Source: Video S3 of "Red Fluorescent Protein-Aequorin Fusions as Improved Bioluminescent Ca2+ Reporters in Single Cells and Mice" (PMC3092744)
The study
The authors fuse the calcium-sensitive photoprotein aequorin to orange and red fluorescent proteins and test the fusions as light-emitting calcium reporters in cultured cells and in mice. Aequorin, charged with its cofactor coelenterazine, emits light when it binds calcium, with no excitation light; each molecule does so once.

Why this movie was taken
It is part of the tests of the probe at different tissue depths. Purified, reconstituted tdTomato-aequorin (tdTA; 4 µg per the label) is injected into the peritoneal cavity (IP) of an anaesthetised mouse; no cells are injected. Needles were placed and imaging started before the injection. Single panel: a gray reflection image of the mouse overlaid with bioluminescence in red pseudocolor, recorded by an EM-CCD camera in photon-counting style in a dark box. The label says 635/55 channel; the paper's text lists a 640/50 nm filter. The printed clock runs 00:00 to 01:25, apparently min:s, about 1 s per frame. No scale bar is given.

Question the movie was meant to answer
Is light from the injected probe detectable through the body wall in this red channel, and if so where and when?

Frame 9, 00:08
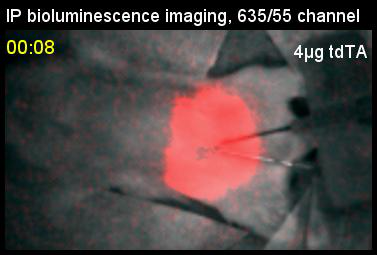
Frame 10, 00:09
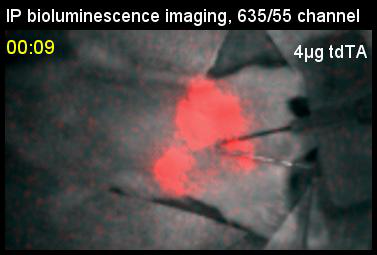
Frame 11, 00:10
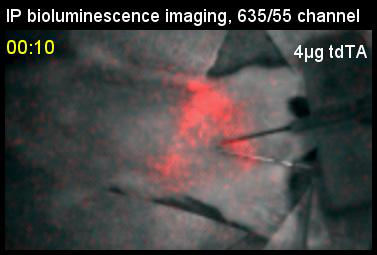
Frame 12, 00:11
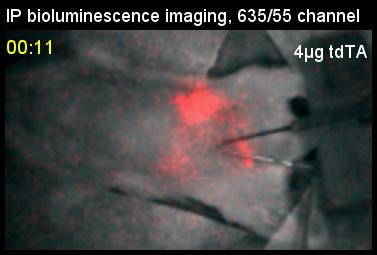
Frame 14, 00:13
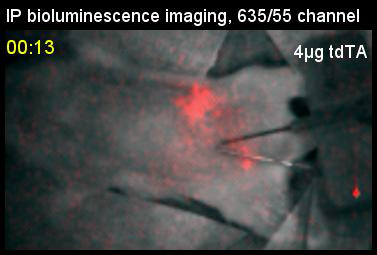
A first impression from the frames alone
Dark centre ringed by emission may be unmixed, still-charged probe rather than spent probe. Seen: a small grainy dim spot lies just beyond the tip inside the 00:08 flash. By 00:09 the tip area is dark while lobes shine on several sides. At 00:31-00:37 an incomplete ring (core, second pocket, flank light, shaft patch) again encloses a dim area beyond the tip. Note 3 read the first dark area as probably the first place to run low. Alternative inference: the centre of the bolus could be low-calcium injection fluid holding charged probe, with light only where its edge meets tissue calcium. That would hide a reserve able to feed a minute of later emission. Established: aequorin is dark without calcium and is often stored with a chelator; whether this injection contained one is not stated. Counter overload at 00:08 is a third explanation for the spot, but it would not explain the dim centre at 00:31-00:37.

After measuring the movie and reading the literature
Dim patch at needle tip lights up later
In one mouse, a calcium-sensing light protein injected into the belly left a dim patch just beyond the needle that was later filled by light from three sides, which fits unused probe in calcium-binding fluid but does not prove it.

The main claim, that the dim centre held unspent probe, could not be tested directly: there is no probe fluorescence, no chelator comparison and only one injection. What can be tested is whether the dim centre is real and whether the place was finished after the first flash.

When reconstituted tdTomato-aequorin enters the peritoneal cavity, a dim patch appears just beyond the needle inside the first flash and is surrounded by brighter lobes a second later. Enclosed minima deeper than 25 occur in 9 of 32 frames and in 0 of 40 control frames. But the ring is not stable. The hole moves about 20 pixels between 00:08-00:10 and 00:36-00:37, and most minima found in one frame are no longer fully enclosed in the next. The first reader joined two transient patterns.

The patch stays weak for about 20 seconds, reaches 101 by 00:54-00:59, and then goes out. Light approaches it from left, right and top; its middle lights later than its sides, while the lit area shrinks from 7,519 to 1,433 pixels. The bottom edge does not retreat, and a downward shift accounts for part of the pattern. So the place was not finished: calcium reached probe waiting there, or charged probe moved in.

Chemistry favours a charged reserve. The first reader thought the chelator unstated, but the Methods put the protein in 1 mM EGTA, comparable with free calcium in body fluid (established knowledge). In the paper's muscle and skin tests, probe in tissue gave little light until CaCl2 raised it tens-fold at both sites. A minute of light from a protein spent in about a second of saturating calcium also needs delayed contact. I put charged, calcium-poor probe in the patch at about 60%, and later inflow to an empty or spent patch at about 25%. A continuing push, or CaCl2 from the second needle, is not excluded.

The source paper already supplies most of the explanation. It attributes minutes-long light to calcium diffusion and mixing, and cites faster diffusion for this movie. Fig. 6C appears to show this injection with the same weak gap; Fig. 6B, from one other mouse, has a notch at the needle tips. The paper is the nearest known result. Only the spatial sequence is left, in one animal, and it is a modest detail of a known mixing effect.

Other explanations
(1) Spent or empty patch, with charged probe moved in later by flow, gut motion or pocket collapse: about 25%. For: total light rises again from 319k (f18) to 602k (f37), pockets shift, and there is a downward component. Against: light approaches from three sides, which a one-way drift would not give. Not excluded. A continued syringe push would put fresh charged fluid at the tip and so overlaps with the favoured reading.
(2) Shadow or obstruction by an organ: about 10%. Against: same pixels bright at f39-60.
(3) Display or detector overload at 00:08: about 5% as sole cause. Clipping is real, raw counts are unavailable, but the dim area persists in f10-11 as light falls.
(4) Compression and photon noise: 0 of 40 control frames reach depth 25, so excluded for the 9 counted frames; possible for weaker enclosures.
(5) CaCl2 through the second needle causing the late rise: cannot be excluded; text and label mention only tdTA here.

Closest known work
Nearest: PMC3092744 (source, opened) gives the mixing explanation, EGTA buffer and CaCl2-releasable reserve. Left as new: only the spatial sequence in one injection (dim patch at the tip, later filled from three sides).
PMC4930207 (opened): aequorin injected in mouse eye, lit by tissue calcium, lasting up to 1.5 h because coelenterazine had to diffuse to it. Same: light limited by an arriving reactant. Differs: other reactant, no ring or core in the passages read.
PMC4537489 (opened): successor probe, purified protein in 1 mM EGTA fired by calcium in vitro; no injected protein bolus found.
PMC1991622 (opened): GFP-aequorin transgenic mice; no injected photoprotein found.
Other hits were seen only as titles and openings; none matched the spatial pattern.

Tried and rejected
Stable single ring from 00:08 to 00:37: rejected (9 of 32 frames, failing most cross-frame checks, hole moves). Periodic breathing-like flicker: p=0.18. Overload as sole cause: rejected. Distance versus last-lit time with a centre chosen from late light (rho -0.82) was partly circular, and that script then crashed. Repeated with centres from the early dim patch: rho -0.77, -0.81, -0.67, negative in all 4 quadrants each time, but this also fits any shrinking cloud, so it is not counted as proof of a charged core. Light totals were not used for stoichiometry because of clipping.

